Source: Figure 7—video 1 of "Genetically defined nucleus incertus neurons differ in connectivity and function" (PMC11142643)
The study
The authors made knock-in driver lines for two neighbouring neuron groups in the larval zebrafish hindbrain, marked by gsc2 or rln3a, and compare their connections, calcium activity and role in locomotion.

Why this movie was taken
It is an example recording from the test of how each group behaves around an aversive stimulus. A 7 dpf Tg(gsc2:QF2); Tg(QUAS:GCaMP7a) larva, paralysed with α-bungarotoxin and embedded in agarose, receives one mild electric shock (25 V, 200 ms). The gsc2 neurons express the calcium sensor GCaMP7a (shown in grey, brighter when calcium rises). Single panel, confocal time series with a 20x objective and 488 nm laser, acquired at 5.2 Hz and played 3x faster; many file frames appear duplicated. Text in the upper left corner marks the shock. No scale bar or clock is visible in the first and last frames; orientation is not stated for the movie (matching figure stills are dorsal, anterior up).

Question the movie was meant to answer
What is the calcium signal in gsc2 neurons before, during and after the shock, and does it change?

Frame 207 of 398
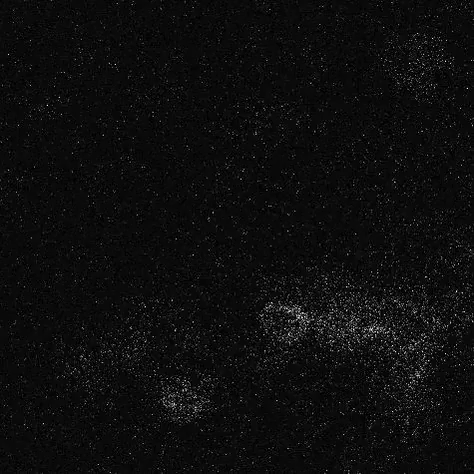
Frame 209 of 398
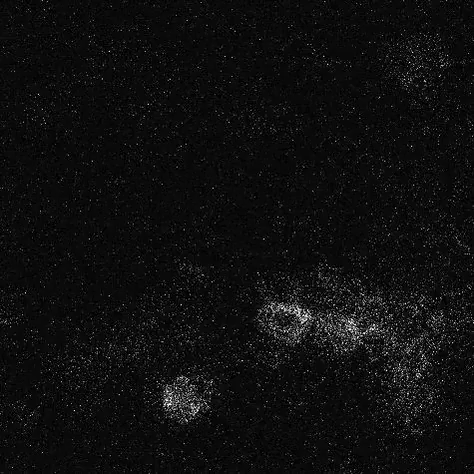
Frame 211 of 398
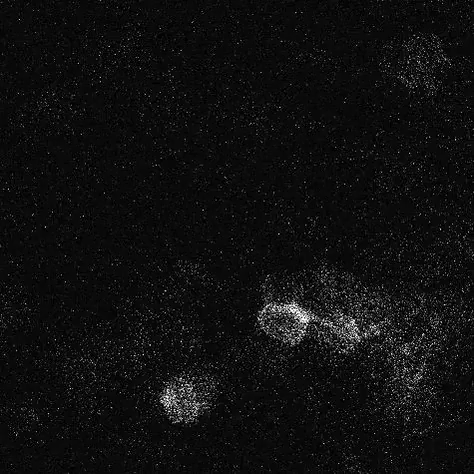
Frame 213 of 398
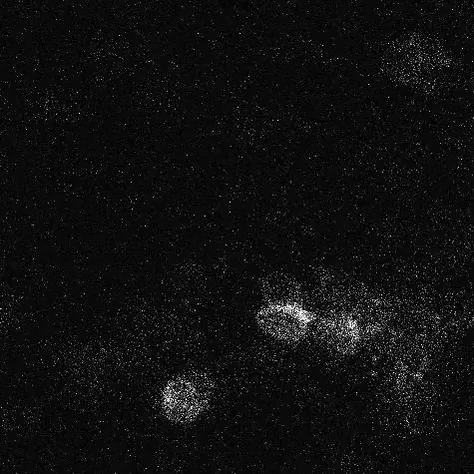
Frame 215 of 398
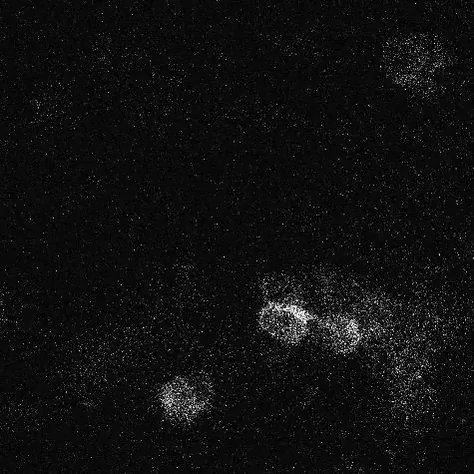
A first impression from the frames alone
A selective subset of gsc2 neurons on both sides responds strongly and transiently after the shock label. Seen: a flat GCaMP7a baseline through the label, then a step at frame 207 in separate cells. My notes put the peaks at about four to ten times pre-shock at 211-215, with most of the rise gone by about 249-260. Much of the weaker side and the flanking soma change little in that step. Established: a fast rise and slower decay is how GCaMP reports a spike burst. Inference: aversive input excites part of this population at the same time on both sides. This answers the movie's question, but for one larva and one trial.

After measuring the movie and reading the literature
Fish hindbrain neurons flash after a mild shock
Just after the shock label in this one fish, 6 of 13 measured regions of labelled hindbrain neurons brighten clearly, only one of them across the presumed midline, which is mainly the shock response the authors already report.

No sham, repeat, second gsc2 larva, reference colour or logged stimulus is available, so the movie shows a response after a label; that the shock caused it is inferred.

What is seen: the 398 file frames are 199 real frames shown twice. Before and during the label the named cells are flat. At frame 207 a round cell, its neighbour, the outer tail and a compact cell across the presumed midline rise together, peaking at frames 211-215 at 6.4, 4.2, 4.2 and 9.9 times baseline, 18 to 33 times their largest earlier step. Three of them measured for decay halve in about 1.3 s. Quick rise and slower fall is the established form of a GCaMP response.

How many: of 13 regions placed on labelled tissue, 6 step more than any of 48 cell-free tiles: those four, a top-right cell and an upper-left cell. Seven do not: some are weak or slow, and the upper axon-like patch is flat. So 'a subset responds strongly' stands, with two more members than the reader listed. 'On both sides' rests on one clear cell on the left (1 of 5 regions, against 5 of 8 on the right).

Against the reading: fixed bright dots lose half their contrast at about the same moment and recover only after more than ten seconds, so the tissue probably shifted in depth. This cannot make a tenfold rise that halves in 1.3 s, but can change which cells look strong. Four of 48 cell-free tiles also rose mildly, and a pixel count (72% of tissue) proved too generous. Some cells brighten again late without a label.

Timing: the rln3a movie carries its label on the same frames and its small mean step comes at the same real frame. The 2.5 s from label onset more likely reflects label placement than slow neurons (inference). None of 9 rln3a regions steps to twice its pre-label maximum, but their large spontaneous swings make that test strict.

The source paper says gsc2 neurons are quiet and respond robustly to shock, cites this movie and plots 93 neurons from 11 larvae. The main finding is theirs. Unreported are responder fraction, sides and order; scaling each trace to its own range hides gain. Mouse nucleus incertus NMB neurons respond to footshock when it triggers locomotion, in bulk recordings, so aversive input and motor command stay unseparated. What remains new is a possible fast-to-slow order in one larva, which needs repeated shocks, a red reference and unscaled traces.

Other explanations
1. Depth shift at the shock. For: fixed bright dots (mean of 6) lose contrast from 7.5 to 3.5, below every pre-label window of equal length (minimum 5.8), beginning about real frames 100-103, and recover by frame ~300 (7.1); apparent sideways shift up to 1.8 px, itself biased by the brightening. Against: dots stay low through real frames 118-140 while cells decay with 1.3 s half-time; gain of 4-10x. Sole cause 5%; contributor to who looks strong or weak 50%.
2. Electrical or detector artefact. Against: region-specific sizes, seconds-long decay, background almost flat. For: small rise in some cell-free tiles (4 of 48). 1-2%.
3. Chance spontaneous burst. For: later events without label (compact cell about 31 s; upper-right soma and round cell rising from 30 s to the end). Against: no such step in 17 s before, and the paper's 93-neuron mean jumps at shock. 4%.
4. Motor command or arousal rather than aversive input: not separable; free larvae swim more just after the shock (Figure 8D-E), paralysis blocks movement not the command. 30-40% as contributor.

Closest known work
PMC11142643 (opened, source): same neurons, stimulus and response, already plotted for 93 neurons; left as new only the per-cell size and timing in one larva. PMC6959274 (opened, passages): mouse nucleus incertus NMB neurons rise robustly to footshock when it causes immediate locomotion; same region and kind of stimulus, but mouse, another cell type, and bulk photometry without single cells. Szonyi et al. 2019, cited by the source: PMC7210779 was tried from memory and is not in the open collection, so not compared. PMC10284381 and PMC8913896: search openings only, not opened.

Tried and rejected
My first draft said 'most' neurons respond, from 72% of pixels; withdrawn after cell-free tiles and low-signal pixels also passed the looser tests. Twice the pre-label maximum (8 of 13 regions pass) was dropped as criterion for the same reason. Response during the label: none seen. Splice: none seen, frames paired throughout. Lower pixel noise while the label shows, in both movies, with mean level little changed: probably encoding. Saturation: minor. Spill from the round cell as source of the upper-left rise: rejected. Defocus as sole cause: rejected on time course.

